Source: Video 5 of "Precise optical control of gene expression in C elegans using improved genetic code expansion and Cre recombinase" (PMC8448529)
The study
The authors build a photocaged Cre recombinase for C. elegans. A 365 nm laser aimed at one cell uncages Cre, which switches on a loxP-controlled gene in that cell. They use it to put a light-gated channel into chosen touch receptor neurons and then test behaviour.

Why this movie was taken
It belongs to a set comparing animals with the red-light-activated channel Chrimson::mKate2 in both posterior touch neurons (PLML and PLMR), in only one of them, or in neither (mock-treated). Here only PLML, the left one, carries it. The worms were grown with all-trans-retinal, the channel's cofactor, and crawl freely on a thinly seeded agar plate inside a copper ring (inner diameter 17 mm, the dark circular border). Greyscale view of the whole worms; no fluorescence is shown. The whole plate is lit with 617 nm light; in the matching assay, pulses lasted 1 s, every 30 s, at 74 mW/cm². The number and times of pulses in this clip, and its playback speed, are not stated.

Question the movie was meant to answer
Does the worms' movement change when PLML alone is stimulated with light, and if so, how?

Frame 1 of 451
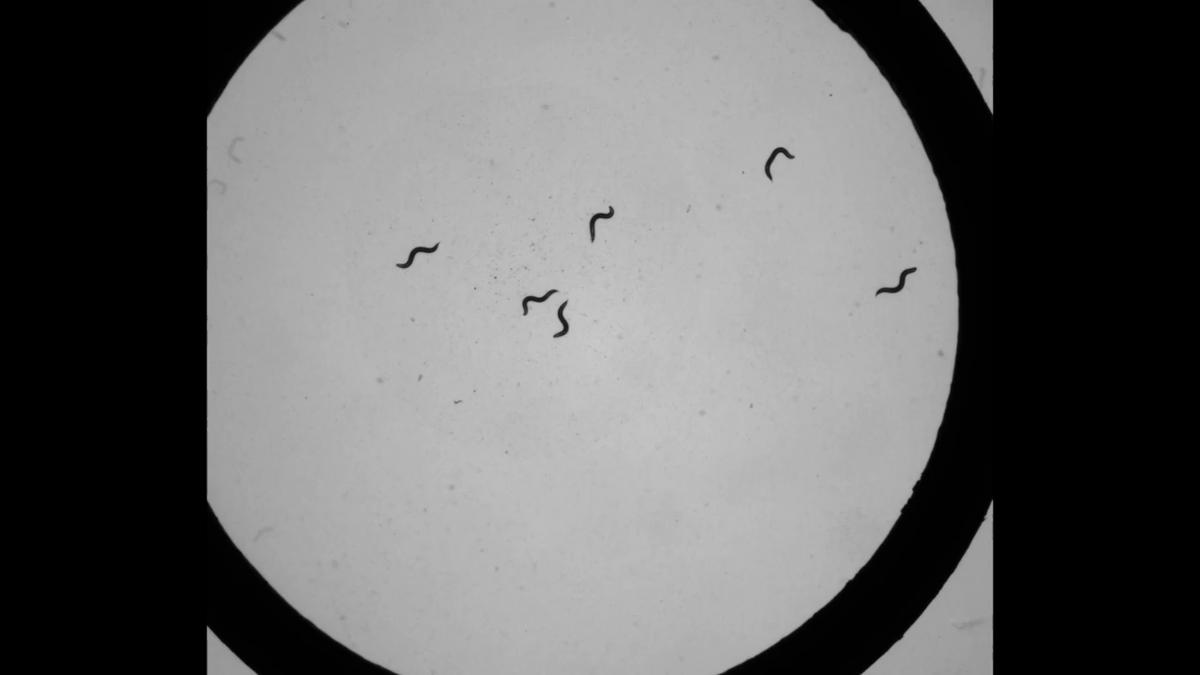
Six worms are crawling freely on the agar, and the circuit under test sets whether each one moves forward or backward. A worm crawls by passing alternating dorsal and ventral contractions of its body-wall muscle along its length; cholinergic motor neurons excite one side while GABAergic neurons relax the other.

From other work, gentle touch to the tail is sensed by PLML and PLMR. They are coupled by gap junctions to the PVC interneurons, which with AVB promote forward crawling, while their chemical synapses are thought to restrain the backward-command neurons. Tail touch therefore normally makes a worm accelerate forward, whereas anterior touch makes it reverse.

Here Chrimson bypasses touch: with retinal bound, 617 nm light opens this cation channel and depolarizes PLML, leaving PLMR without direct drive. The test is whether one half of the pair is enough to change movement.

For now the worms hold S-shaped or hooked postures, as expected of healthy muscle and intact dorsal-ventral coordination. They are scattered, with two close together, and share no heading or posture that would suggest a common response. One still cannot give speed or direction, or show whether the light is on, so this is only a starting reference.

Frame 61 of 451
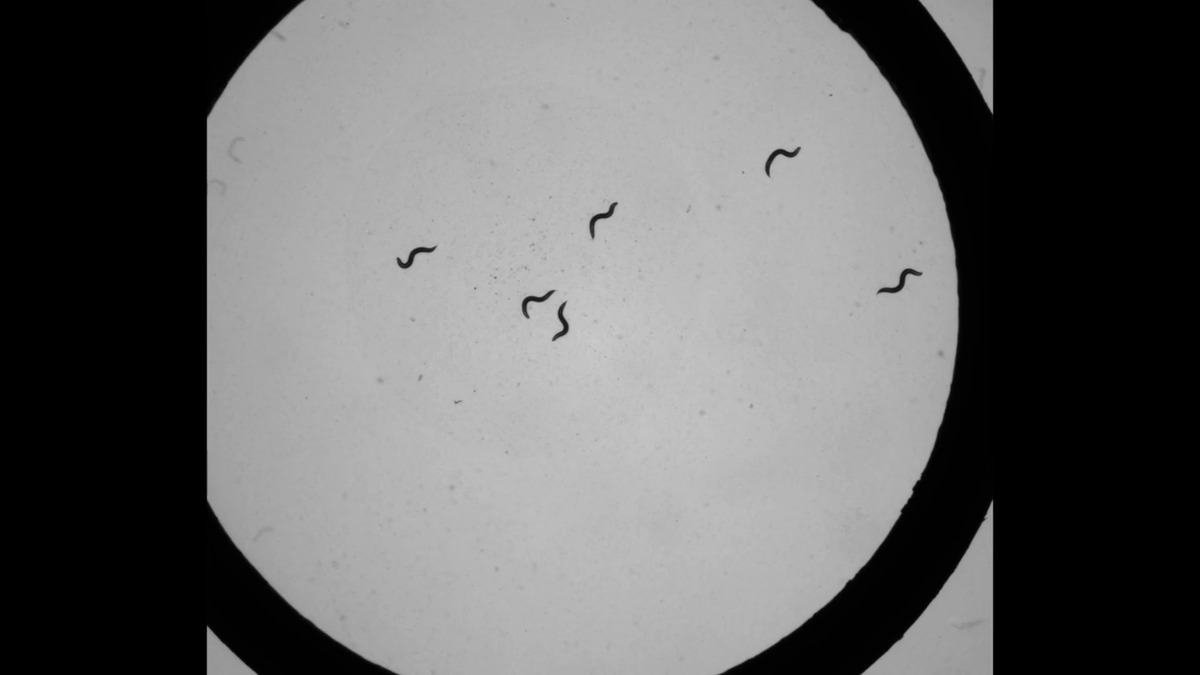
The worms are crawling slowly and independently, which looks like baseline locomotion rather than a shared response to PLML activation. Each slides along its own body axis by a small fraction of a body length: three move toward the nearer side of the ring, while the left-hand worm and the close pair go roughly the opposite way. New bends form at the leading end, most clearly where a hooked tip uncurls and extends, and the rest of the body follows nearly the same track. Body-wall muscle waves are therefore pushing against the agar with little slip.

The leading ends are probably heads, because they are blunter and the trailing ends taper to a finer tip, clearly in four worms and less so in the close pair. This makes it forward crawling, normally driven by AVB and the B-type motor neurons. No worm visibly reverses or suddenly speeds up, so nothing suggests a jump in PVC drive. Food slows crawling through dopamine in other studies and may contribute here, although the unknown playback speed prevents judging true pace. This interval serves as a provisional baseline.

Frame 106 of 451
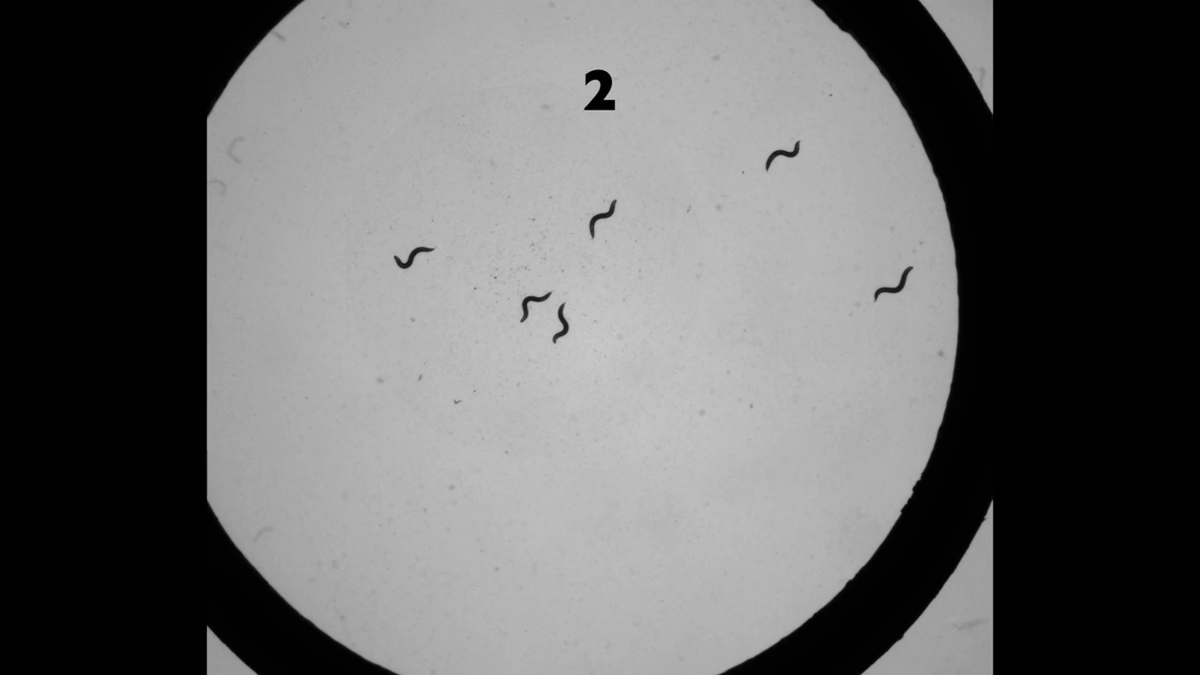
The worms are still in baseline locomotion: a countdown has started and reached 2, so the light pulse to PLML is probably still to come. Five worms keep creeping along their previous paths by only a small fraction of a body length. The upper worm near the ring bends its leading tip while its body follows, which fits a bend passing back from the head under AVB and B-type motor neuron drive.

The worm closest to the ring behaves differently. It pauses, then from about frame 80 slides back along its own track by some 14% of a body length, with its tapered tail now leading away from the ring and forming a new bend. Its blunter head end had been leading, so this is a reversal, in which AVA and the A-type motor neurons normally take over from the forward circuit. Worms reverse spontaneously in other studies, and it may also have sensed the ring. Because only one animal switched, before the expected pulse, this shows background variability that any PLML response must exceed.

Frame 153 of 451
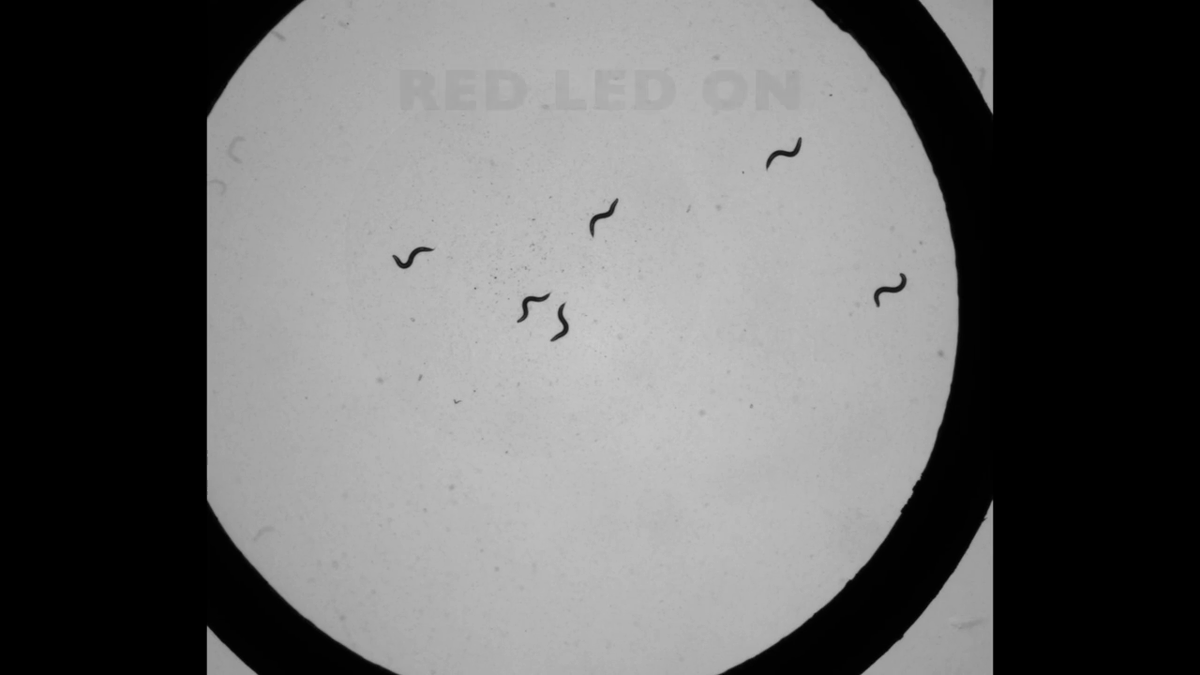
The worms are still in baseline locomotion as the light arrives: the "RED LED ON" label is just fading in, and the copper ring starts to glow faintly in this image, so Chrimson in PLML is probably only now opening. Five worms have crept forward by no more than about 5% of a body length, with no shared acceleration. At the countdown's pace this took about 1.5 s, so the forward circuit was running at a slow, dwelling-like pace.

The upper worm near the ring swings its leading tip from side to side while its body barely shifts. This supports that end being the head, whose neck muscles can bend independently of the body wave.

The worm closest to the ring keeps backing for most of the interval, by about another 14% of a body length, while its head curls into a hook. It stops only as the light comes on. The hook is probably the deep head bend that often follows a reversal and reorients the animal. Because it formed before the light, a later turn or forward run in this worm alone would be weak evidence for a PLML response.

The second worm of the close pair slips back slightly in this last image. That is so close to light onset that a spontaneous reversal is as likely as a response.

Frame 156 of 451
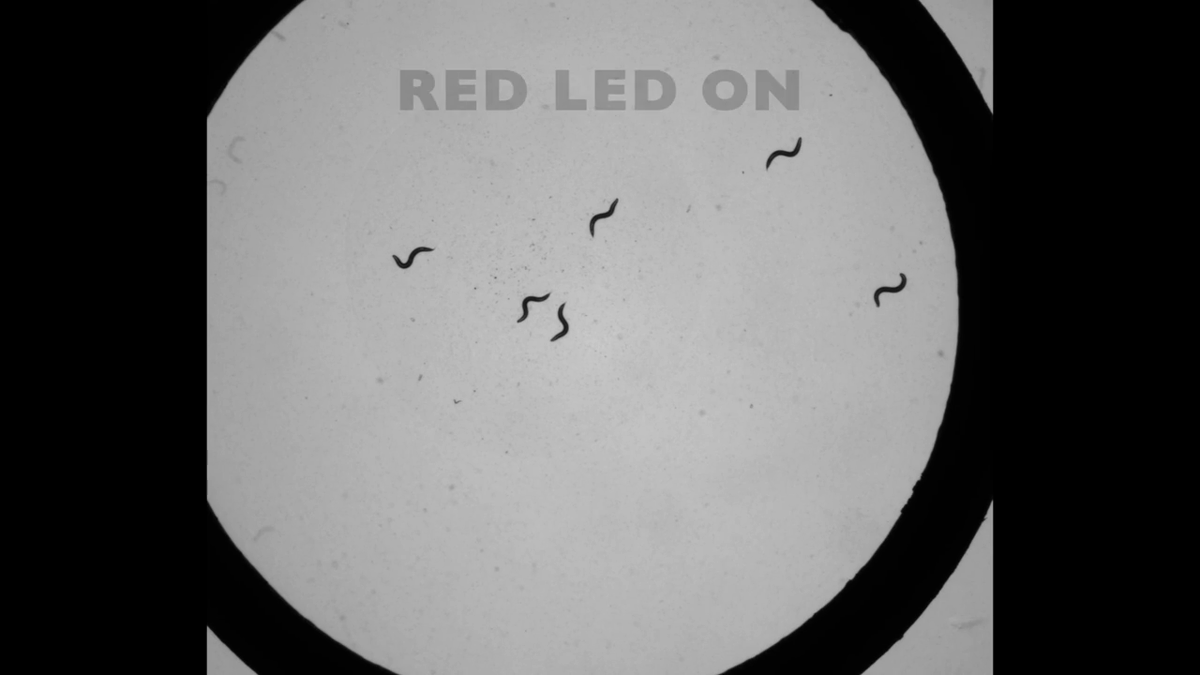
None of the six worms can show a response yet: each keeps its posture and place while the "RED LED ON" label darkens, because the worm images refresh only every four frames and none has been added since frame 153. The stillness does not mean the light has made them pause.

The copper ring keeps its faint new glow, so the light is on even though the label is still fading in. Chrimson should therefore be opening and depolarizing PLML within milliseconds, as red-light channels do in other neurons. Movement must lag behind this. PVC has to be recruited through its gap junctions with PLML, forward drive has to build in the B-type motor neurons, and muscle then has to contract against the agar. A behavioural delay of a few tenths of a second would be unsurprising.

The worm closest to the ring still holds its hook, so its turn has not advanced.

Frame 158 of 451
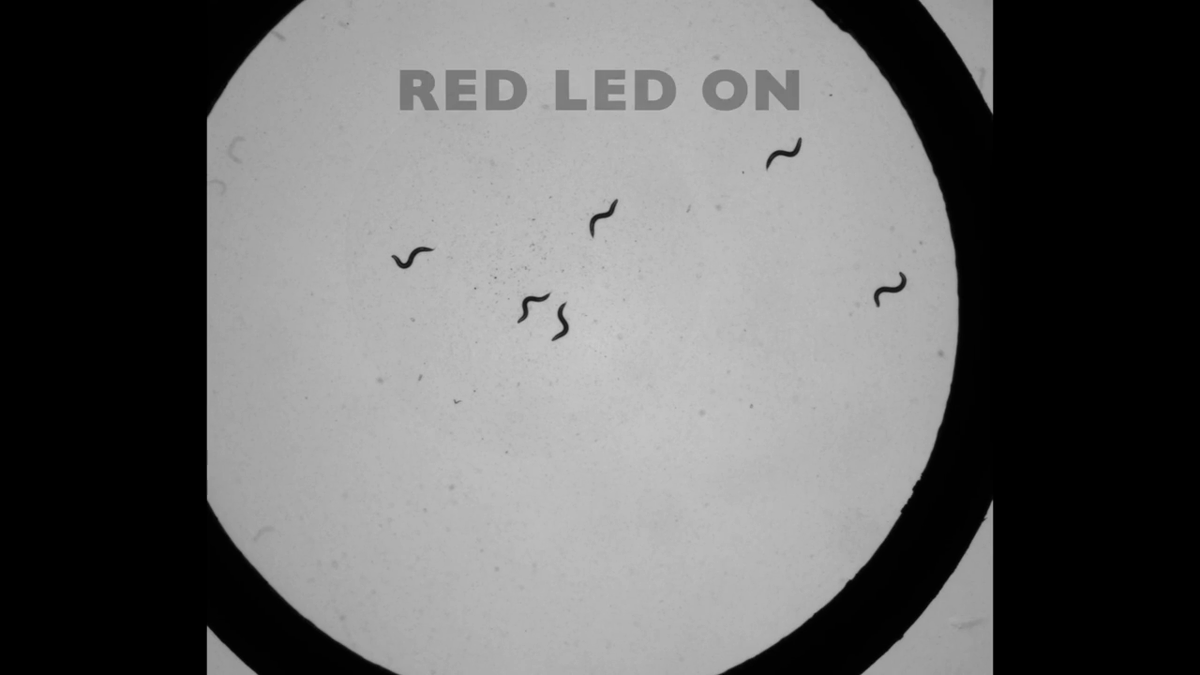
The forward circuit shows no response to PLML yet, but one worm is backing. One new image arrives in this interval, and in it the second worm of the close pair slides about 2% of a body length tail-first along its track, continuing the small slip seen as the light came on. This is probably a short reversal, normally an AVA and A-type motor neuron state. It began within about 0.1 s of light onset or before it, so it is more likely spontaneous than caused by PLML.

The middle worm may also slip back, but by so little that it could be measurement noise. The worm closest to the ring has stopped backing and begins to loosen its hook. The other three hardly move, which fits a PLML signal still working its way through the interneurons.

No worm twitches, shortens or straightens. Light-gated channels placed directly in body-wall muscle or in cholinergic motor neurons make worms contract within a fraction of a second in other studies. The lack of any such jolt fits a channel confined to a sensory neuron, though it is early evidence.

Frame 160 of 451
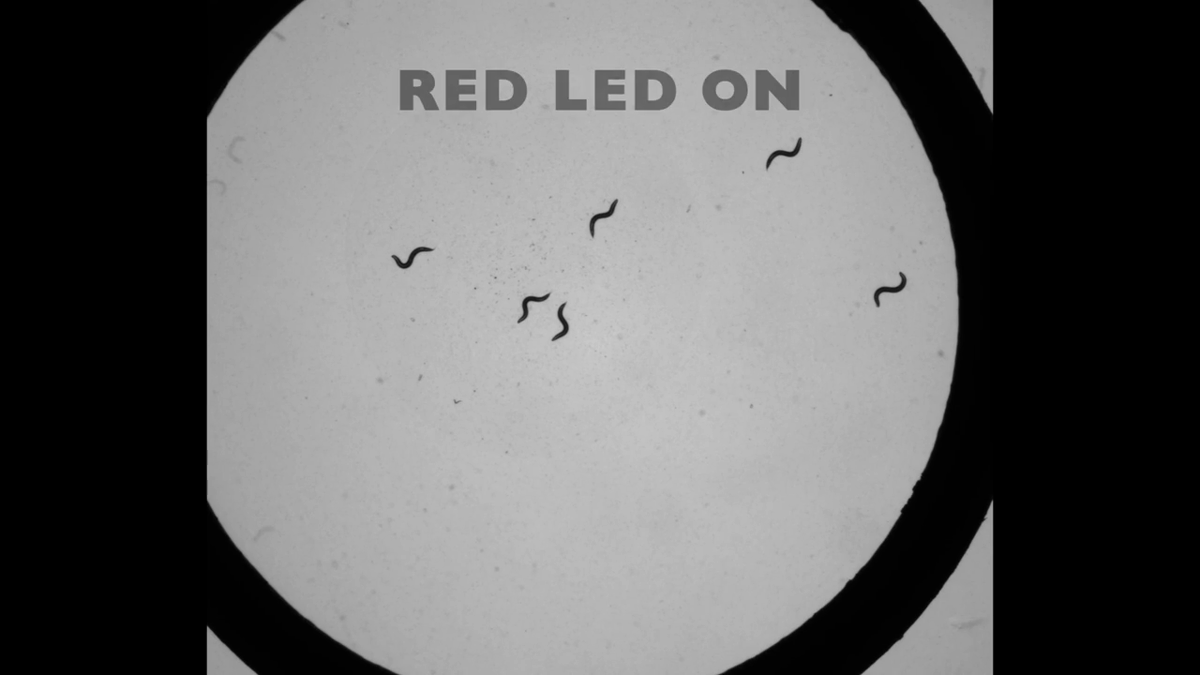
None of the six worms has changed its movement here, because no new worm image has arrived since frame 157; only the label has darkened further. The faint glow of the ring persists, so Chrimson is probably open and PLML depolarized.

If the countdown marks seconds, about 0.25 s has passed since the light came on. That is still within the time the signal could need to pass from PLML through PVC to the B-type motor neurons and muscle, so this stillness neither supports nor rules out a response to stimulating PLML alone. For the same reason, the short reversal of the second worm of the close pair cannot be said to have stopped.

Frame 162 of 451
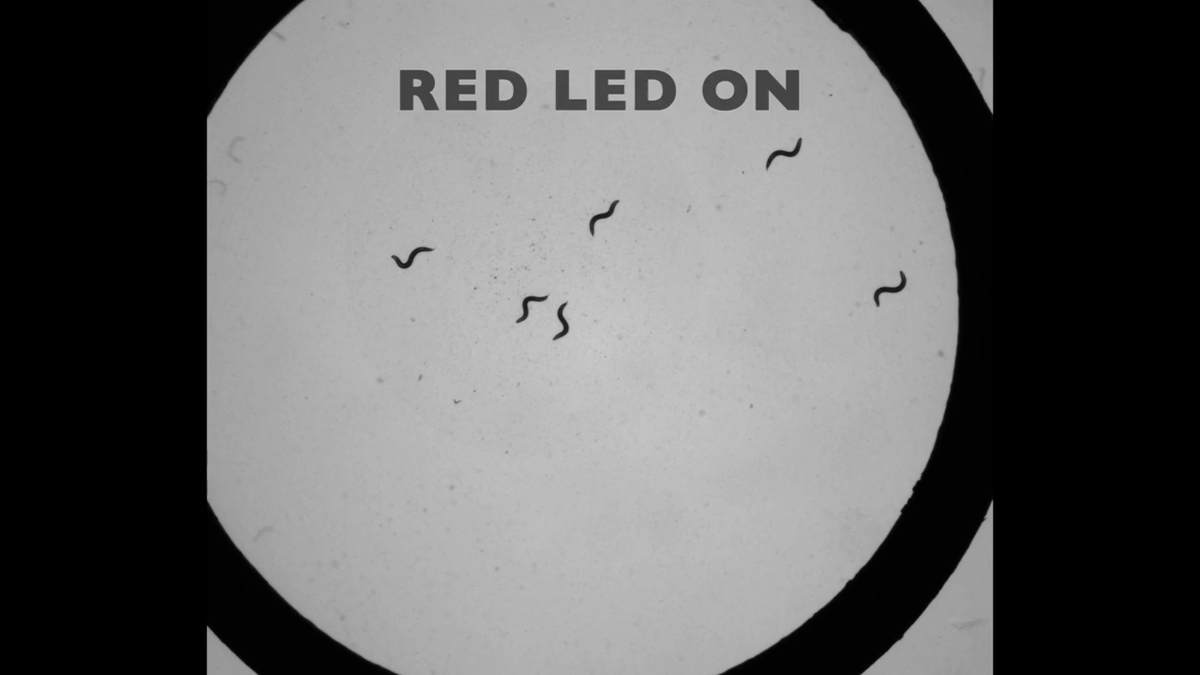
The first response is probably appearing, because the forward circuit quickens in two worms at once. The left animal of the close pair slides forward by about 4% of a body length in one new image, its tail drawn in along its track; before the light such a step was well under 1%. The middle worm also draws its rear end up and advances about 2% along its earlier path, and the worm closest to the ring opens its hook and edges forward.

If these are the starts of forward runs, PLML depolarization has probably reached PVC and raised drive to the B-type motor neurons without PLMR's direct help. At the countdown's pace the left animal of the pair starts 0.13-0.4 s after the light, a delay that would suit a sensory-to-muscle pathway.

The second worm of the pair does the opposite: it keeps backing, by another 2-3%. The left-hand worm and the upper worm near the ring show no clear forward step. The response is therefore uneven, and a single step could still be spontaneous.

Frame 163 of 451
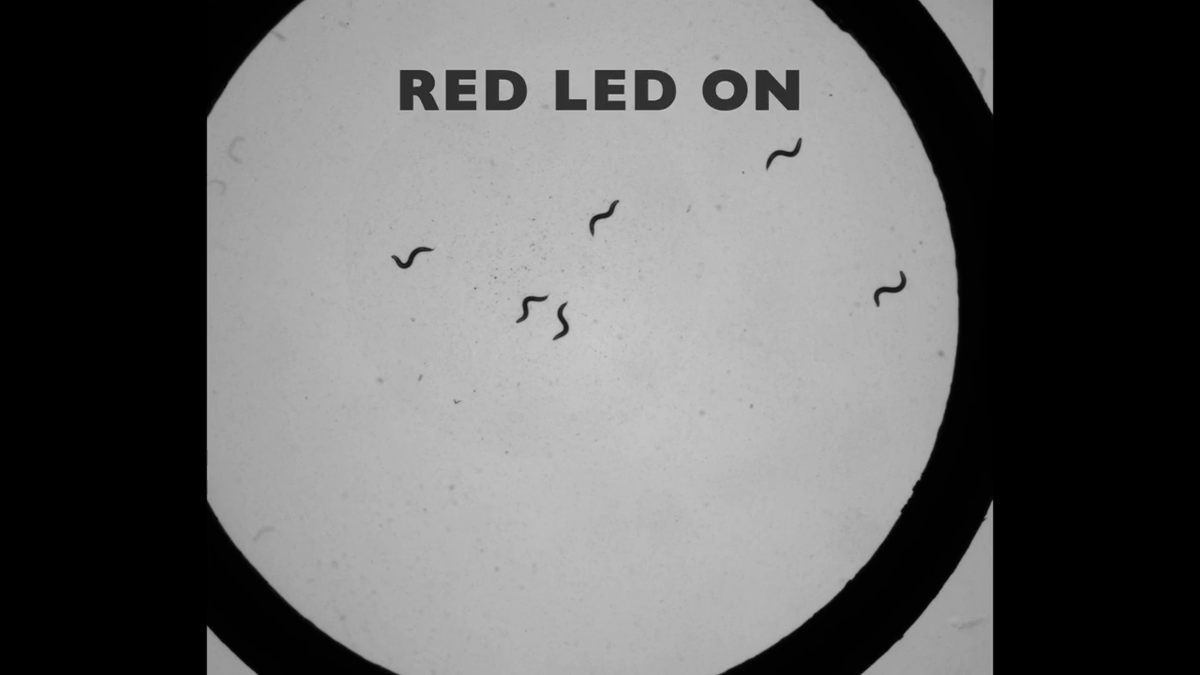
The worms' movement does not change over this single frame: all six hold the same bends and positions, including the two that had just quickened forward. No new worm image has arrived since frame 161, so this cannot show that a forward run has stopped or that PLML's drive onto PVC has failed.

The label darkens while the worms stay fixed, because the worm recording refreshes only every fourth frame. The slide of the left animal of the pair at the last refresh was therefore about 0.13 s of crawling shown at once. It still counts as a real quickening, since earlier refreshes at the same interval showed steps of well under 1% of a body length in that animal.

Whether PLML alone raises forward drive needs more than one step. A real response should appear as sustained travel along each worm's own track, faster than its earlier creep and shared by several animals.

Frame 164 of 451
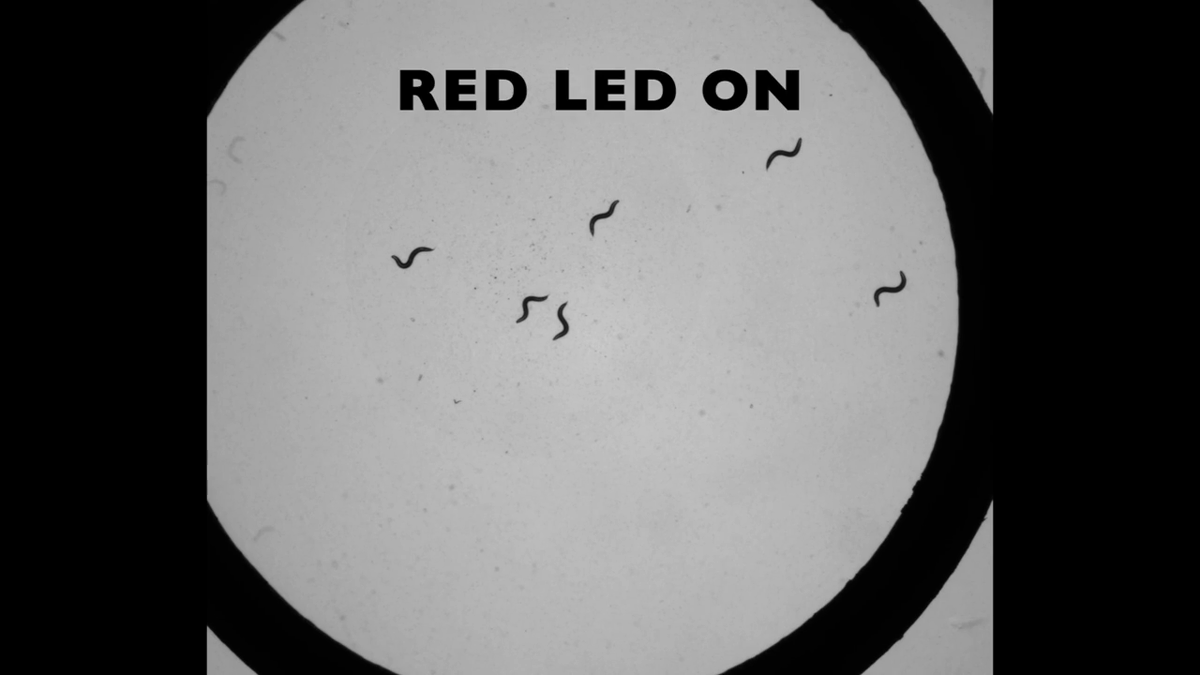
None of the six worms moves over this single frame, because the worm image is still the one that appeared at frame 161. The "RED LED ON" label has now reached full darkness. The agar as a whole is no brighter, but the copper ring and one patch of agar have glowed faintly since the label first appeared, so Chrimson has probably been open and PLML depolarized for about 0.4 s.

The stillness therefore says nothing about whether PVC is passing the signal on, and it does not count as a pause. If PLML alone is enough, several worms should soon travel along their own tracks faster than their earlier creep; if it is not, their slow, uncoordinated baseline should return.

